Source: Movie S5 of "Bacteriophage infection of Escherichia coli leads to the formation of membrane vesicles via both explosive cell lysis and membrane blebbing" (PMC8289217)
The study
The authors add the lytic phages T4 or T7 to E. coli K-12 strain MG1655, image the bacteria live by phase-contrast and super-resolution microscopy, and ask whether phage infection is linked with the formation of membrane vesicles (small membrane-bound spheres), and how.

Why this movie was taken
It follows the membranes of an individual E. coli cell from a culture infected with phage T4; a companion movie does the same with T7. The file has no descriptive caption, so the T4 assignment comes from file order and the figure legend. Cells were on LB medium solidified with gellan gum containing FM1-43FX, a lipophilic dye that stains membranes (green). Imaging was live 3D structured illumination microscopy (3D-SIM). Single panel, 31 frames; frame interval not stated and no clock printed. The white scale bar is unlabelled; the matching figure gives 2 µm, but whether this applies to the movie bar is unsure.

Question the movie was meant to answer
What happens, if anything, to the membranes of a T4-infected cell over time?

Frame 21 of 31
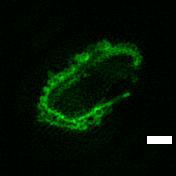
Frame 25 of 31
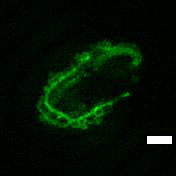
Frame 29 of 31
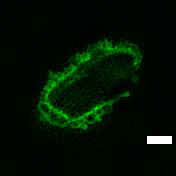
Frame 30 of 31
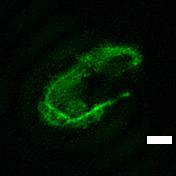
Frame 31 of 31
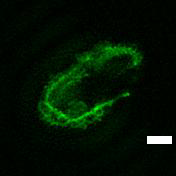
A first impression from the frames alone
Many 'vesicles' may be pockets between a shared outer sheet and the inner line, held apart by bridges. Seen: around the pole, several dark-centred compartments share one outer boundary and are divided by short cross-lines reaching the inner line. The ring beside the tapering sheet has its own rounder outline. Inference: two structures may coexist, true curled or resealing vesicles and blisters pinned at remaining attachment points. Known: the outer membrane is normally linked to the wall by proteins such as Lpp, OmpA and Pal, so surviving links could set where the bridges lie. If so, counting every ring as a vesicle overestimates vesicle formation, and vesicle size might be set by anchor spacing.

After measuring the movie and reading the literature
Burst bacterium's late 'vesicles' may share one sheet
After one phage-infected bacterium burst, three neighbouring dark spaces at its surviving end sat under a common outer outline, so they may be compartments rather than separate vesicles, but one optical plane cannot tell these apart.

First, the limits. This is three compartments at one pole of one cell, in one of four SIM movies. Whether each compartment is a closed sphere needs a z-stack, and the role of wall links needs mutants; neither can be tested here. The one available test for single or double walls, brightness, failed its control: division septa in S8, which contain at least two membranes, look no brighter than free cell walls.

What is seen holds up. When the outer layer is straightened, three dark spaces sit under one outer arc, divided by cross-lines 9-12 px apart. Their positions persist in frames 22-29 (mean pairwise r 0.87), and the same detector finds few peaks in lumen or background. The pattern is fully settled from about frame 24-25. A rounder ring lies beside the tapering sheet, as described. Compression sharpens block edges, but several bridges lie off that grid. By matching Fig. 3c the interval is about 2 s and the compartments about 0.4-0.5 um.

The time course supports a mixture. At frame 14 the pole is mainly one envelope with curled rings inside. From frame 15 a bright inner line appears and later spans the pole. At 4 of 15 two-line angles the outer line is still on the pre-lysis outline with the inner line well inside, as expected if the envelope split. At the other 11 the outer line is outside the old outline, as packed vesicles or blebs would give. A vesicle-like ring also occupies the site at frames 15-20, and the outline later becomes more scalloped. I put shared-sheet pockets and packed closed vesicles about level. The reader's warning that not every ring can safely be counted as a vesicle is fair; that the count is too high is not shown.

Pinning by surviving anchors is not supported. The early bridge pattern does not match the late one in place, and a slide improves it only to about the chance level, so movement and new formation cannot be separated. Published links are about 7 nm apart and evenly spread, far denser than these bridges.

S6 shows curls and fragments, S7-S8 separate blebs on intact cells. The paper calls the products circular vesicles with lasting topology; its figure stops at frame 14. The nearest known work is curling and annealing in P. aeruginosa (PMC4834629). What remains new is a late divided layer in a single cell, of unproven structure.

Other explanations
(1) Closed vesicles packed against the inner line whose touching walls look shared at this resolution: about 0.45. For: rings at frames 12-20, 11 of 15 angles outside the old outline, scalloping. Against: smooth outer arc at frame 22. 
(2) Blisters pinned at surviving wall links that set their size: about 0.05. Against: at frames 17-20 the bridge pattern does not match the late one in place (r 0.01-0.27); allowing a slide raises it only to 0.28-0.51, against a random 95% level of 0.46, with equally plausible shifts about -8 and +10 px, one spacing either way. A slide, or an inner line moving relative to the bridges, is therefore not excluded; fixed positions are not supported. Links are published at about 7 nm spacing, about 9 nm without Lpp, and Lpp is evenly spread over cylinder and pole. A few links surviving wall digestion remain possible. 
(3) Compression or SIM artefact: about 0.05. Blocking is real, but off-grid bridges persist.

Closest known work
Nearest: PMC4834629 (passages opened): P. aeruginosa explosive lysis, same dye and SIM; fragments curl and anneal into vesicles. Left as new: a late divided layer with a common outer outline, in one E. coli cell. 
PMC12448975 (passages opened): gaps between wall links control vesicle production in E. coli; nanometre gaps, living cells, no lysis. 
PMC9858504 (passages opened): Lpp dense and homogeneous on sacculi. 
PMC10865782 (passages opened): lambda lysis, plasmolysis-like bays before lysis, vesicles after; no compartments in passages read. 
PMC8529241 (passages opened): double-layer vesicles from explosive lysis in Shewanella; end products only. 
PMC8386018 (search abstract only): plasmolysis at the cell tip with vesicles forming there in an E. coli mutant.

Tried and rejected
Bridge brightness as a count of walls: dropped after the S8 septum control failed; the model also could not exclude spheres under a sheet, and the brighter sheet-side bridge lies on a block edge. 'Outer layer follows the old outline': narrowed from the whole pole to 4 of 15 angles. 'Dividers definitely move': weakened, since a slide cannot be excluded. Bridges as compression edges: not enriched on the grid, weak test with 7 bridges. Frozen blocks: none.

